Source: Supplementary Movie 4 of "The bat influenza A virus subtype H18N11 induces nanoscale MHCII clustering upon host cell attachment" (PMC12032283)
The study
H18N11 enters cells using the protein MHCII rather than sialic acid. The authors use single-molecule localisation microscopy (PALM) to study how MHCII is organised and moves at the cell surface where virus particles attach.

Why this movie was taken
It is the second example for a mutant MHCII, with 11 substitutions in the α2 domain, used as a comparison for wild-type MHCII. Live MDCK-II cells stably expressing the mutant fused to photoconvertible mEos3.2 were seeded on dye (DiD)-labelled virus particles fixed to the coverslip ("inverse attachment"). Magenta marks the labelled particle's position; the grey-white signal is presumably the MHCII localisations (colour not stated). Single panel. Raw images used 30 ms exposures; localisations were rendered in 6 s time bins. The printed clock runs from 0 to 127 s over 18 frames (about 7.5 s per frame, which does not exactly match the stated binning). Scale bar 1 µm.

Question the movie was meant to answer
Where and when does mutant MHCII signal appear, relative to the virus particle, over about two minutes?

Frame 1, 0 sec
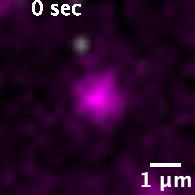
The basal membrane of a living MDCK-II cell is resting on H18N11 fixed to the glass, so MHCII diffusing in that membrane can meet the virus from above. MHCII is an αβ heterodimer that normally presents peptides to CD4 T cells; H18N11 uses it as its entry receptor in place of sialic acid. Each H18–MHCII bond is thought to be weak, so firm attachment would need several receptors gathered under one virion (proposed in PMC10325068), either by capture of diffusing molecules or by contact with pre-existing clusters. The mutant carries 11 substitutions in the membrane-proximal α2 domain, which modelling and mutagenesis place at the centre of the H18 contact (PMC10325068), and the movie asks whether it still collects at the particle.

At the start it has not visibly done so. The DiD-labelled particle gives one strong spot about 1.1 µm wide at half height. In-focus optical blur of a single, roughly 100 nm virion would give only about 0.3 µm, so the particle may be out of focus, elongated or several virions together, and its true contact area is unknown. The only clear MHCII signal, presumably the grey-white one, is a compact patch about 1.8 µm away. That patch could be a small cluster, or one slow molecule localised repeatedly within the time bin. The empty membrane elsewhere does not mean receptor is absent: only the few photoconverted mEos3.2 molecules are seen in any bin, and fast-diffusing ones may escape detection.

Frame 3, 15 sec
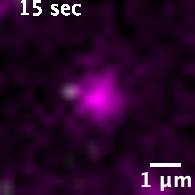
The mutant MHCII comes close to the virion but does not visibly stay there. The patch seen at the start is gone by 7 s, when a weaker MHCII signal appears within the particle's blurred edge, about 0.5 µm from its centre. By 15 s nothing remains at that spot, and the clearest signal lies roughly 0.9 µm from the centre, on the same side. Most fainter signals elsewhere also last only one frame. At 7 s receptor also shows at the border of the view, roughly 3.3-4 µm from the particle, where it is only partly seen.

This turnover favours brief sightings of single molecules over a stable cluster, although a cluster could move or go dark. Single mEos3.2 molecules emit in short bursts separated by dark gaps, with blinking cycles of seconds (PMC7536177), so the signals at 7 and 15 s are probably different receptors, though one blinking receptor is possible. If they were one receptor, 0.4 µm in 7.5 s would mean slow or confined diffusion. A captured group should reappear at one place as new molecules are photoconverted, and so far none has. The particle signal, unchanged down to its background, is probably a still reference image, so it cannot report virus movement.

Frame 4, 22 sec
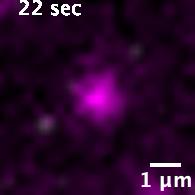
The mutant MHCII still shows no capture at the virion: its clearest signal is now about 1.9 µm from the particle's centre, a second, weaker one lies about 2 µm away on the opposite side, and none is visible over the centre. The bright signal seen at 15 s has faded, leaving only a faint trace within about 0.2 µm of its former place, still roughly 0.9 µm from the centre.

That trace is the first hint of MHCII seen twice in nearly one spot. It could be a slowed receptor, a small group with another member photoconverted, or a chance passage. It lies well outside the bright part of the particle, so contact is unlikely unless virus extends further than its label suggests or the two channels are misaligned. The new signals are probably other receptors becoming visible. One receptor could also have covered the 1.4 µm from the 15 s position at about 0.06 µm²/s, plausible for a diffusing membrane protein, so appearance and movement cannot be separated here.

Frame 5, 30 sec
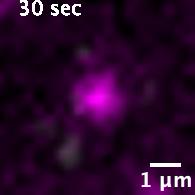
The mutant MHCII is still scattered around the virion rather than gathering on it. Its largest signal is now about 2 µm from the particle's centre, broader and more diffuse than the compact patch at 22 s. Two weaker ones lie about 1.6 and 1.7 µm out on other sides. The broad patch is probably one receptor wandering while its fluorophore lasted, or a few receptors passing through the same region; a tightly held receptor should give a compact spot.

The receptor 1.6 µm out lies within about 0.25 µm of the patch seen at 0 s, and a faint, spread remnant persists within about 0.2 µm of the bright 22 s signal, about 2 µm from the virion. Recurrence therefore also happens far from the virus, which weakens any link between the earlier trace and viral binding. Slow or confined diffusion, or a small receptor group, could explain all of these.

Faint MHCII also appears at the particle's blurred edge, as two adjoining traces about 0.7 µm from its centre, with one barely detectable trace about 0.2-0.3 µm from the centre. These are close approaches, but too weak to show capture.

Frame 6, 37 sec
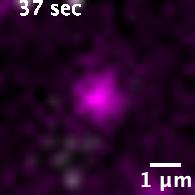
The mutant MHCII still does not gather at the virion, and the latest close approaches, 0.7 µm or less from the particle's centre, have left no clear signal. Within about 3 µm of the particle, receptor is now detected mainly off one side. The broad patch seen at 30 s has given way to several faint spots about 1.4-2.9 µm from the virion, with a brighter, compact one about 2.8 µm out.

Two faint spots lie within roughly 0.3-0.4 µm of the old patch's centre, but neither repeats its position. This fits mobile receptors better than a fixed cluster. The spots could be pieces of one wandering receptor's path, or several receptors each seen briefly.

Strong receptor signal also shows at two places cut off by the border of the view, about 3.3 and 4 µm from the particle and close to where receptor was seen at 7 s. The cluster of sightings on one side is therefore only part of the picture. It may mean that receptors are locally confined or more abundant, or that the membrane there lies closer to the glass; with so few molecules, chance could also explain it. Both regions lie far beyond this particle, so its binding is an unlikely cause.

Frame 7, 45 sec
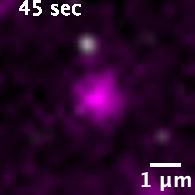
The mutant MHCII returns to the place where it was first seen: a bright, compact signal appears about 1.8 µm from the virion's centre, within about 0.2 µm of the patch at 0 s and about 0.25 µm from a weaker sighting at 30 s. Such a spot could be one receptor localised repeatedly within the bin, or a small group. Slowing or holding therefore seems to recur here without this virus, perhaps through cortical actin corrals or endocytic pits, neither of which is labelled. Only a doubtful trace lay about 0.4 µm away at 37 s, so a newly photoconverted receptor is more likely than one that moved in.

The run of receptor sightings on one side has largely ended: the compact spot there is gone and only a faint smear remains, about 2-2.4 µm from the virion. This weakens the idea of a lasting receptor-rich zone. A weaker receptor signal appears about 2.5 µm out on another side. A very faint trace at the particle's blurred edge, about 0.7 µm from its centre, lies within about 0.1 µm of one seen at 30 s, but it is too weak to count as capture.

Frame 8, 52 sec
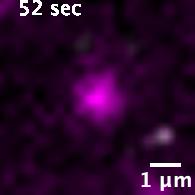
The mutant MHCII now shows its clearest persistence so far, but about 2.5 µm from the virion. The weak signal seen there at 45 s has brightened within about 0.1 µm of its earlier place and gained a short, dim tail about 0.5 µm long. A receptor held in a small membrane domain, or a small group in which another member was photoconverted, would give this repeat. So would one fluorophore whose emission spanned two time bins. The tail suggests a receptor moving into or out of the spot, or a second one passing nearby; the frame gives no direction.

The bright receptor spot about 1.8 µm out has dropped to a faint remnant within about 0.2 µm of its place, probably because its fluorophore bleached or the receptor left. The doubtful trace at the particle's edge is gone, and no receptor shows over its centre. So the mutant's clear repeat sightings occur away from the virus, while those at its edge are barely detectable. Membrane confinement or chance explains this better than viral capture.

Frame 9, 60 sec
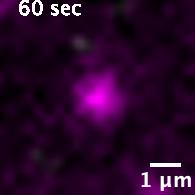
The mutant MHCII has lost the signal that looked most persistent, while another site well away from the virion shows receptor again. The bright signal about 2.5 µm out is gone, tail included, so its two sightings need no lasting cluster; its fluorophore probably bleached or the receptor moved off.

The faint remnant about 1.8-1.9 µm from the particle has instead brightened, within about 0.1 µm of its previous place and of the patch seen at 0 s. Seen at the start, bright at 45 s, dim at 52 s and brighter now, this is the best candidate so far for a local receptor group or a membrane spot where receptors pause. One slow molecule that blinks could explain the last three sightings, since mEos3.2 can go dark and return, but it explains less easily a return after most of a minute. The site lies far from the labelled particle.

Elsewhere, a few very faint receptor traces appear about 2.5-3 µm out. None shows over the particle, so halfway through the movie the virus has not visibly collected the mutant receptor.

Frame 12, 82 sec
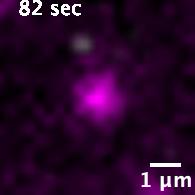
The mutant MHCII keeps returning to one small membrane site, but that site is about 1.8 µm from the virion. The spot fades to a faint trace by 67 s, stays weak at 75 s with its centre wandering by up to about 0.4 µm, then at 82 s becomes the brightest signal in view, within about 0.1 µm of its 60 s position.

This site has now shown receptor, sometimes barely, in successive frames from 45 to 82 s, as well as at 0 s and nearby at 30 s. That is long for one mEos3.2 molecule, so a single blinking receptor looks less likely than before. New photoconversion within a local receptor group, or several receptors pausing at one site such as an endocytic pit or actin-bounded domain, fits better. An unlabelled virion or a fluorescent speck on the glass cannot be excluded.

Other receptor traces, about 1.4-3 µm out, remain very faint. A barely detectable one lies at the particle's edge at 67 s, about 0.7 µm from its centre and near the traces of 30 and 45 s. By 75 s almost no receptor is detected anywhere, so an empty particle says little at that moment. The mutant can therefore probably be retained locally without visible capture by this virion.

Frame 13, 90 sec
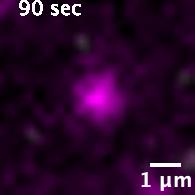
The mutant MHCII is now seen at more places in the membrane, but again none of them is over the virion. The recurrent site still shows receptor within about 0.1 µm of its 82 s position, roughly 1.9 µm from the particle's centre, though the signal is dimmer and smaller. Bleaching or departure of some receptors would explain the loss, while the unchanged position still favours local retention. This site has now shown signal in every frame from 45 to 90 s, after its first sighting at 0 s.

New receptor signals appear about 2.4, 2.9 and 3.6 µm out, on different sides of the particle. Their wide spacing fits scattered receptors becoming visible by photoconversion better than spread from the recurrent site. The farthest could be the receptor faintly seen about 0.7 µm away at 82 s, but a different molecule is equally possible. Receptor is thus detectable around the virion, so the empty centre is not explained by a general lack of visible MHCII, although with so few detections chance remains possible.

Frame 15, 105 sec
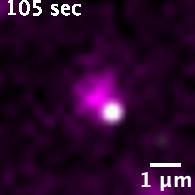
The mutant MHCII now gives its brightest, most compact signal of the movie near the virion, about 0.6 µm from the particle's centre and at its blurred edge. Nothing was visible there at 97 s, so the signal arose within about one frame. That suggests photoconversion of receptor already there, or the sudden arrest of a visible one. Many localisations must fall in one place, from a single nearly immobile receptor with long-lasting fluorescence or from a small group; brightness alone cannot count molecules.

This is the strongest candidate yet for virus-linked retention. The offset is too large for contact with one centred, roughly 100 nm virion, but the irregular particle signal is about 1.1 µm wide and could hold a second or elongated virion, and the channels could be misaligned. Contact is therefore possible but not shown. Similar arrest far from the virus makes coincidence plausible.

The recurrent site about 1.9 µm out still showed receptor at 97 s, slightly stretched, but is dark by 105 s. Its unbroken run from 45 s was thus detectable for roughly 50 s. The other receptors seen at 90 s have also vanished. One faint signal, about 2.5 µm out, lies within about 0.15 µm of the site that was bright at 52 s, so receptor may be returning there too.

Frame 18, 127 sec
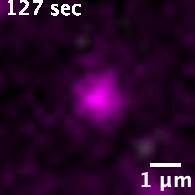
The mutant MHCII stays put at the particle's edge for about 15 s, then is lost. The bright receptor signal, about 0.6 µm from the particle's centre, keeps its position within roughly 0.05 µm through 112 s, is slightly weaker at 120 s, and is absent by 127 s. Such steadiness means real immobility. One unusually long-lived or blinking mEos3.2 could produce it, as could a small receptor group; bleaching, release or uptake could end it.

This is the movie's best case for virus-linked retention, but a second bright signal appears about 4.2 µm away at 112 s, partly cut off by the border of the view, holds its place as it dims by 120 s and disappears by 127 s. The site about 2.5 µm out also brightens at 112 s, within about 0.15 µm of where receptor was seen at 45-52 s. Arrest and return therefore need no contact with this particle.

Receptor also moves: at 120 s broad, faint patches spread over two regions 2-3.7 µm out, probably wandering molecules. The remaining receptors at 127 s are weak and scattered, mostly about 1.9-2.6 µm out, one of them within about 0.1 µm of the old recurrent site. Over two minutes the mutant approaches the virion and pauses beside it once for long, but shows no lasting accumulation over its centre. Whether the α2 substitutions cause this requires the wild-type comparison and more particles.

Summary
H18N11 uses cell-surface MHCII as its receptor. In this assay, receptors diffusing in the basal membrane of a living MDCK-II cell can meet virus fixed beneath it. Because only a few photoconverted mEos3.2 molecules are seen per bin, each signal is a brief sample of a larger population.

Over 127 s the mutant MHCII appeared mostly as short-lived, scattered signals 1.4-4 µm from the particle. It came within the particle's blurred edge at 7 s (about 0.5 µm from the centre) and 30 s (0.7 µm, with a barely detectable trace nearer the centre). It held still at the edge from 105 to 120 s, about 0.6 µm out, and was gone by 127 s. A second signal, 4.2 µm away, also paused, at 112-120 s.

The most persistent site lay about 1.8-1.9 µm from the virion. Receptor was seen there at 0 s, in every frame from 45 to 97 s, and faintly at 120 and 127 s, with sightings about 0.25 µm away at 30 and 112 s. Local retention without this virion is therefore probable.

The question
The movie answers this partly. Mutant MHCII appeared throughout the two minutes, but mainly away from the particle. The close approaches at 7 and 30 s did not last. The stationary signal at 105-120 s is the exception. Its offset is too large for contact with one centred, 100 nm virion, but the particle signal is about 1.1 µm wide and may hold more than one virion, and the channels may be misaligned. No frame shows clear accumulation over the centre.

The paper's companion movies warn against reading the offset as non-binding. In both wild-type examples, bright MHCII lay within 1 µm of the particle, centred about 0.3-0.9 µm off its middle; in one it was largely lost after 45 s, in the other it recurred for most of the two minutes. In the other mutant example receptor appeared over the particle's centre, most clearly at 30 and 112 s. So the sparse particle-side signal here is not a constant property of the mutant.

Sparse detection means undetected binding cannot be excluded. Two examples of each receptor, with different signal levels, cannot show what the substitutions do.

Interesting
1. Receptor recurs about 1.8-1.9 µm from the virion, at 0 s, through 45-97 s, and again at 120-127 s. This could be a receptor cluster, an endocytic pit or an actin-bounded domain; an unlabelled virion or fluorescent debris could also explain it. I am confident of the recurrence, not its cause. In other cells, cytochalasin D left MHCII diffusion unchanged while latrunculin A increased it (PMC3989578), so actin's part is open. Imaging clathrin and actin, disrupting actin, and virus-free controls would test this.

2. A second site about 2.5 µm out showed receptor at 45, 52, 105 and 112 s, within about 0.15 µm, with a weak trace there at 127 s. A 50 s gap followed by return suggests a second retention site, with moderate confidence. Longer recordings compared with randomised positions would show whether recurrence exceeds chance.

3. The pauses at the particle's edge and 4.2 µm away ended together, both dimming by 120 s and vanishing by 127 s. Coincidence or bleaching is likeliest. A focus change is less likely, because weak receptor signals were still detected elsewhere at 127 s; overlapping time bins could contribute. Raw 30 ms tracks, fiducial markers and a longer-lived dye would separate these from receptor release or uptake.

